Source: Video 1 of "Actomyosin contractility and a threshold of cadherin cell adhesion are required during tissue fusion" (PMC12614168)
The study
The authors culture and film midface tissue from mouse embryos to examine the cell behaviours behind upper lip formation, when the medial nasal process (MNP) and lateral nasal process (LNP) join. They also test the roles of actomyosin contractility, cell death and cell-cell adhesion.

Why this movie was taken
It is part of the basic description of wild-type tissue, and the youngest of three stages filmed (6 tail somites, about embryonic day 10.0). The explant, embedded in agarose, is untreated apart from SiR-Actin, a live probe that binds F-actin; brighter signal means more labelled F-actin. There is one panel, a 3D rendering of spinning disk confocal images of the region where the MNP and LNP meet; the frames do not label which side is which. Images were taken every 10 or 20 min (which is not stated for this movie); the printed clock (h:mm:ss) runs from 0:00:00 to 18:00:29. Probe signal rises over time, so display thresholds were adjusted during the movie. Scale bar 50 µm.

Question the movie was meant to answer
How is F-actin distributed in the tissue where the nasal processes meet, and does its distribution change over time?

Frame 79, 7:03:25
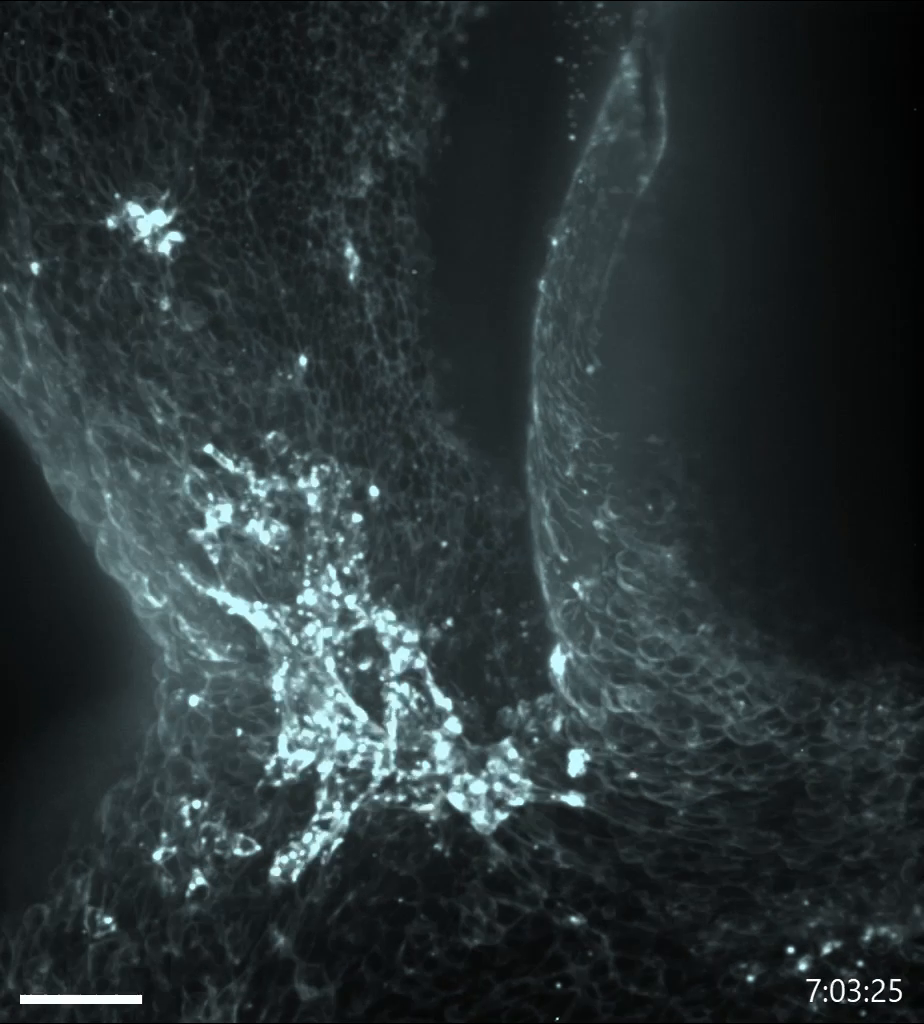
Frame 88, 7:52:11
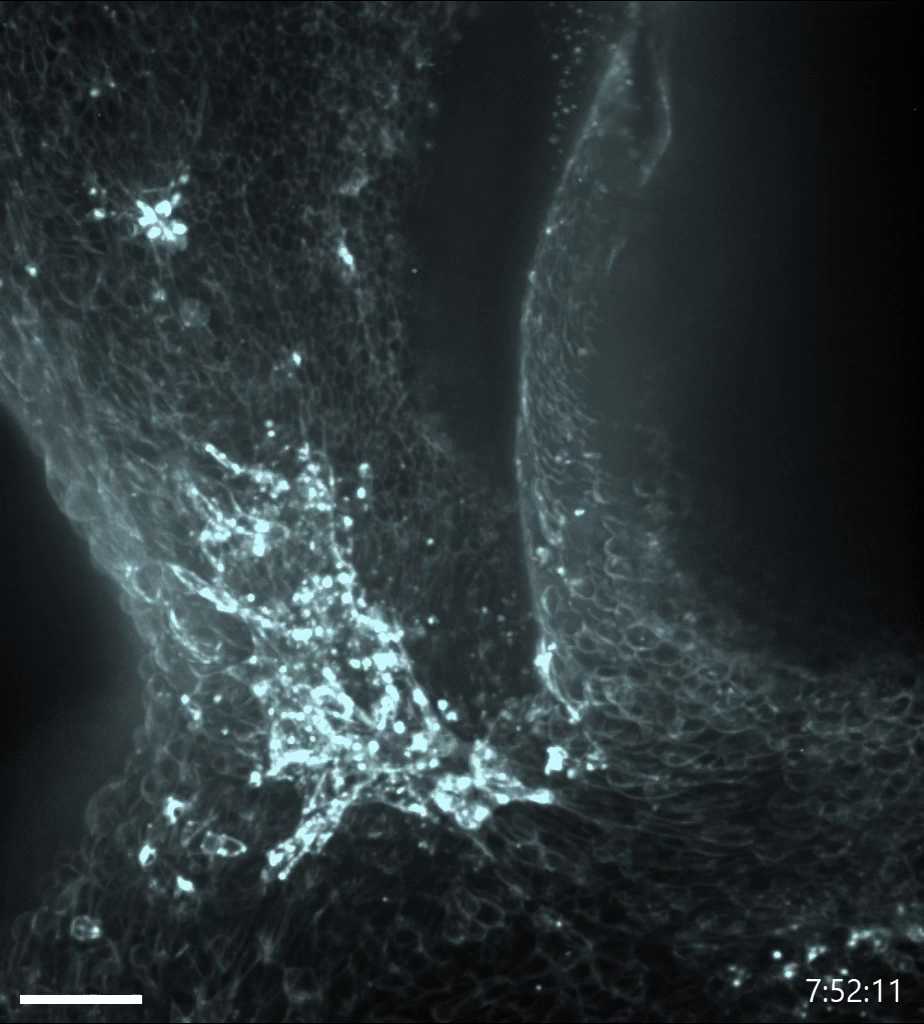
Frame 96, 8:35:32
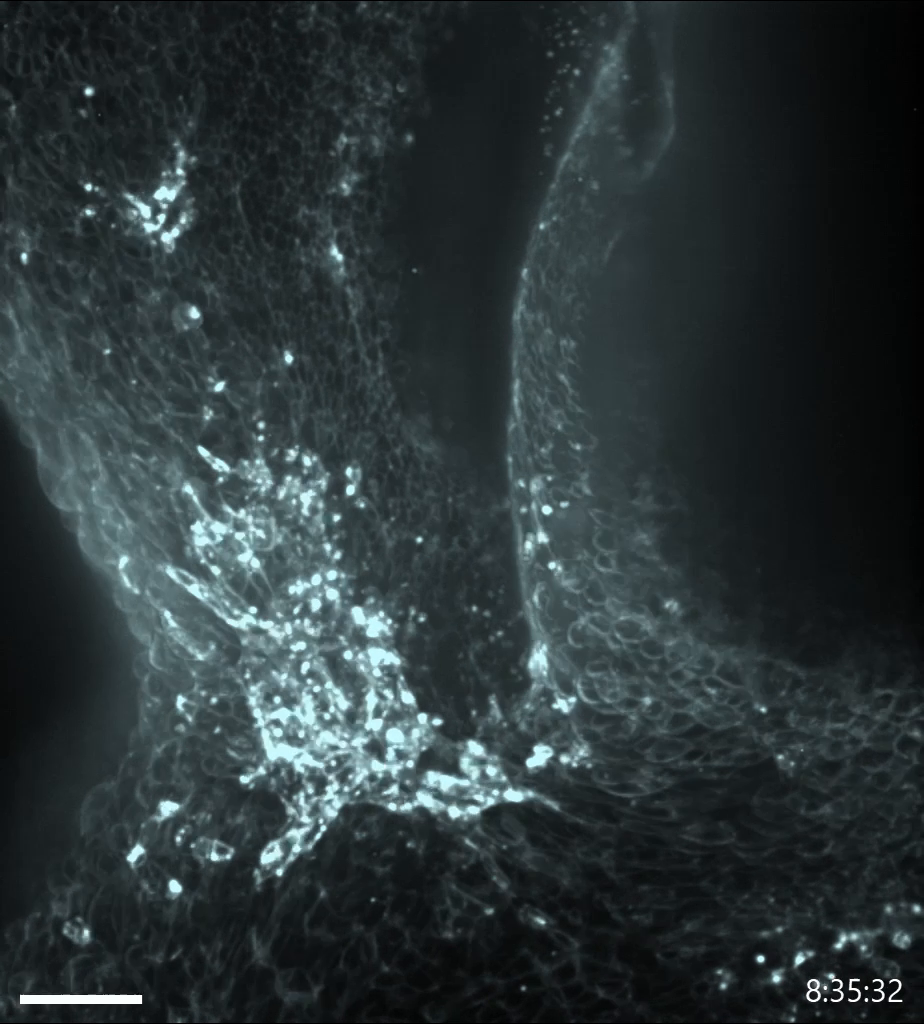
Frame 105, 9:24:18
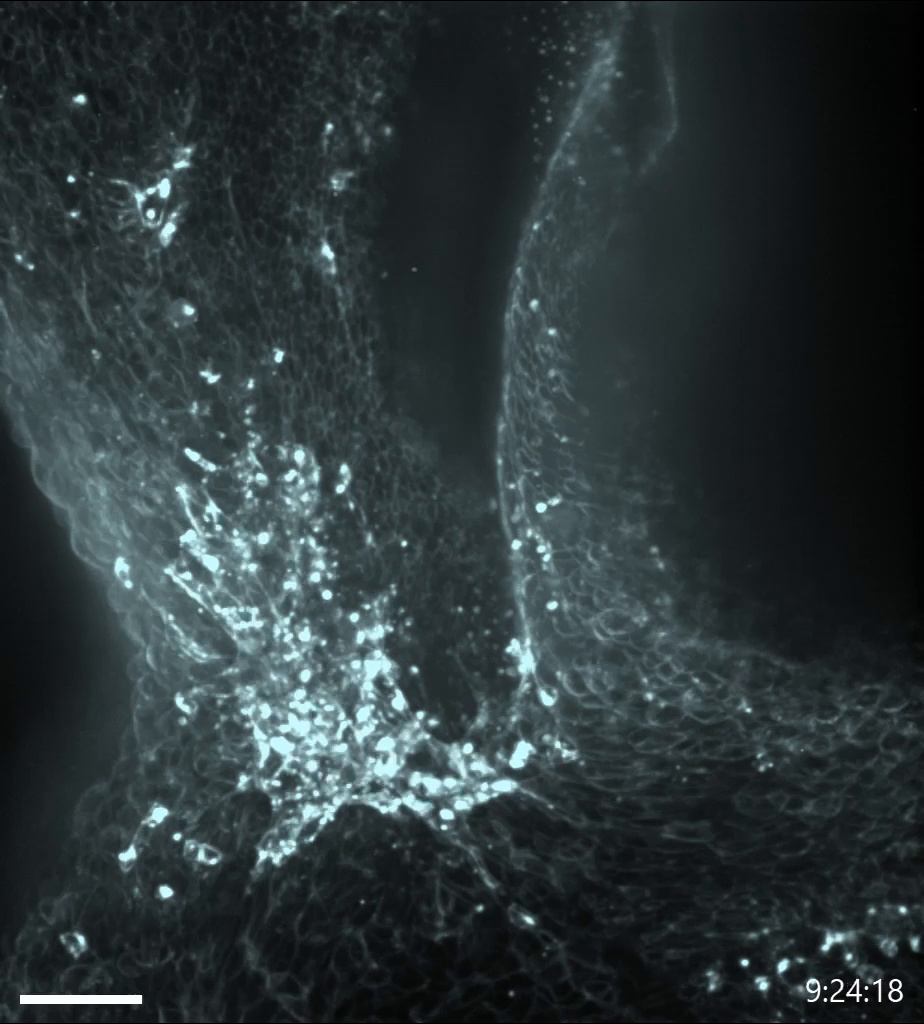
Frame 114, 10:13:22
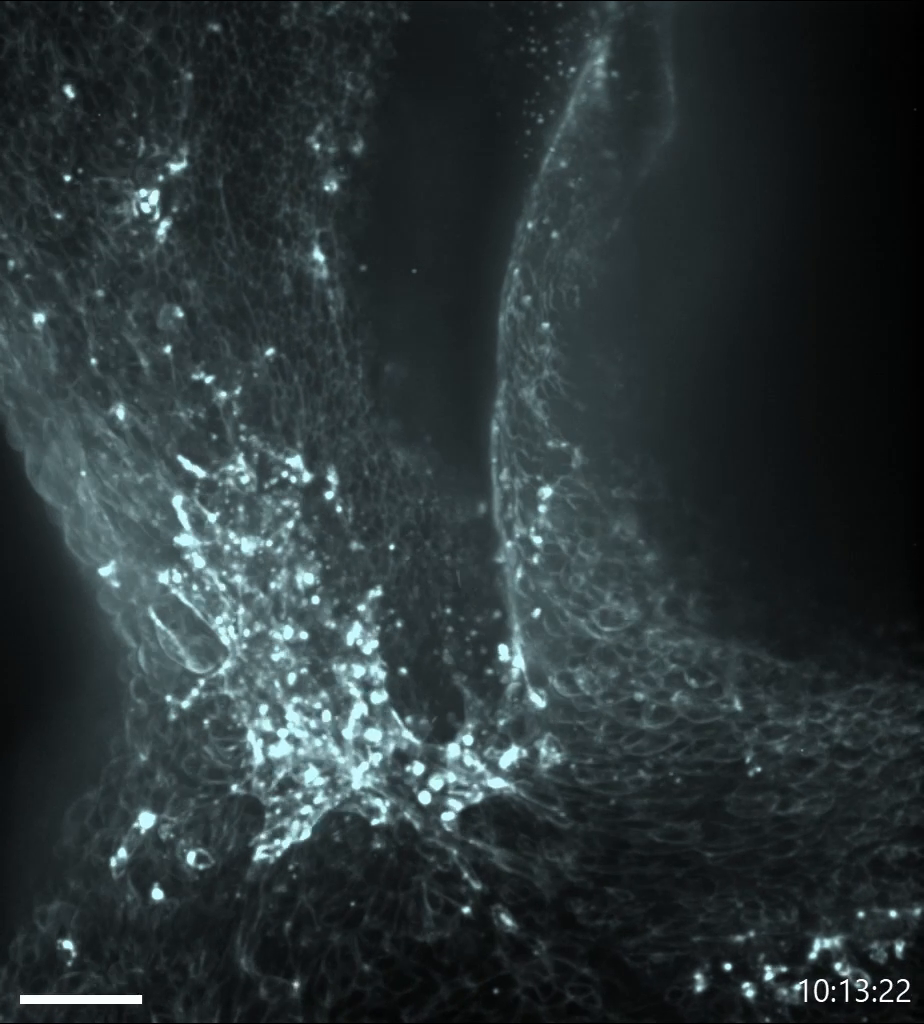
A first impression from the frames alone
The gap seems to widen because epithelium turns over the opposite margin, not because the whole process backs away. At about 6:36 a few bright spots lie some 30 µm inside the gap-facing margin, near a strip of densely packed small cell apices. By about 12:51 similar spots lie about 10 µm from the margin, and by 18:00 they sit on it. By eye, the visible margin retreats roughly twice as far as the spots. If these are the same spots, the tissue between them and the gap has gone out of view. Known biology: the nasal pit deepens by placode invagination, and placodal epithelium has small crowded apices. My inference is that pit epithelium rolls inward here, so the widening would be pit formation rather than failed fusion. The spots may mark a bending line, or may simply be debris on moving tissue. Explant tilt could give the same view.

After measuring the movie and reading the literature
Nasal gap widens mostly because tissue leaves view
In one film of a mouse embryo's developing nose, the opening seems to widen mainly because a strip of lining on one side gradually fades from view, perhaps because the nasal pit is deepening, and only slightly because the two sides move apart.

First, what is missing: the test that would settle the cause, depth over time, needs the original z-stacks. The observation rests on one explant, and 0 of 5 other movies clearly repeat it; none is at the same stage.

The nasal pit lies between the lateral (LNP, left) and medial (MNP, right) nasal processes; Figure 1C gives the sides. The first reader proposed that the opening widens because LNP epithelium turns over its margin.

The observation holds. One bright spot, of about four, is a single object in the same cell mosaic from frame 74 to 200. At y=200 the visible LNP edge approaches the spot column from 38 to 11 µm while the gap grows from 50 to 85 µm; the column's distance to the MNP rim changes only from 88 to 96 µm. All 3 rows that could be measured agree: 65-78% of the widening is tissue that ceases to be seen. Four lower rows gave unreliable margins. The whole explant also drifts left, carrying the MNP rim about 29 µm, so most of the spot's retreat is shared motion, which the first reader missed.

The mechanism is less certain. A sheet rolling over a crest should look foreshortened at its edge, as the MNP rim does (gradient ratio 6-11 to frame 151). The LNP edge mostly does not (0.8-2.2). Its cells stay polygonal, then dim, blur and vanish at a scalloped front, as a gentle slope would on dropping below the imaged depth. In-plane shortening is strongest well inside the margin. A late rim through the spots is seen by eye only; the texture measure does not establish it.

Threshold adjustment is unlikely as the whole cause, since at frame 90 texture persists at y=320 and 380 while y=180-240 fades. But y=350 fades too, so I withdraw a smooth top-to-junction order and weaken this argument.

I favour pit deepening (about 0.55, inferred): mouse placode is known to invaginate from E9.5 over a day, and this explant is about E10.0. Passive sinking or tilt is the serious rival (about 0.3). Nothing identifies placodal cells, active bending, or the nature of the spots.

v2 is weakly similar by eye but fails its texture test; v4 and v5 lack it. The source passages and figures I opened do not report it. Pit invagination is well known, so the value is mainly a caution: projected gap width need not measure process separation.

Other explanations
1. Passive sinking, tilt or focus drift taking a shallow slope below the stack; about 0.3. For: whole explant moves left and shortens (19 µm at left, 41-45 at right, below the junction); drift reverses near frame 60-70. Against: no clear matching gain of view on the right process after frame 74 (by eye). Not excluded.
2. Display threshold changes (Methods) hiding dim tissue; about 0.08 as main cause. Against: at frame 90, y=320 and 380 keep texture (1.17, 1.08) while y=180-240 fall to 0.34-0.52. But y=350 falls too (0.37), so this test is 2 of 3 rows.
3. Cells rounding, extruding or dying at the edge; about 0.07. For: rounded dim outlines and blobs. Against: a broad strip is lost, not scattered cells.
4. LNP truly retracts: rejected as main cause (8-14 µm separation in 3 rows).
5. Spots are different objects or crawl: rejected for 1 spot; open for the others.

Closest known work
PMC6637222 (opened), nearest: review stating that the mouse olfactory placode is a sheet at E9.5, invaginates over 24 h and deepens at E11.5. Same tissue, stage and process; differs in having no live tracking or gap-width split. Left as new: only the split of apparent widening into lost tissue and true separation, in 1 explant. PMC12614168 (source, opened): same movie, different subject. PMC7217937 and PMC4784948 (not opened; abstracts): placode invagination by vertical cell movement or canopy contraction in other organs. Four searches found no live imaging of nasal pit deepening.

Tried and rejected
LNP retreat as main cause. Fold crest for most of the period. A smooth top-to-junction order of loss, claimed in my first draft, is withdrawn: y=350 breaks it. First margin detector failed in lower rows and late frames; the second still jumps. Flow seeded in vanishing tissue locked to haze. Template vectors in the hazy upper right were incoherent. v2 texture test showed no clear loss.

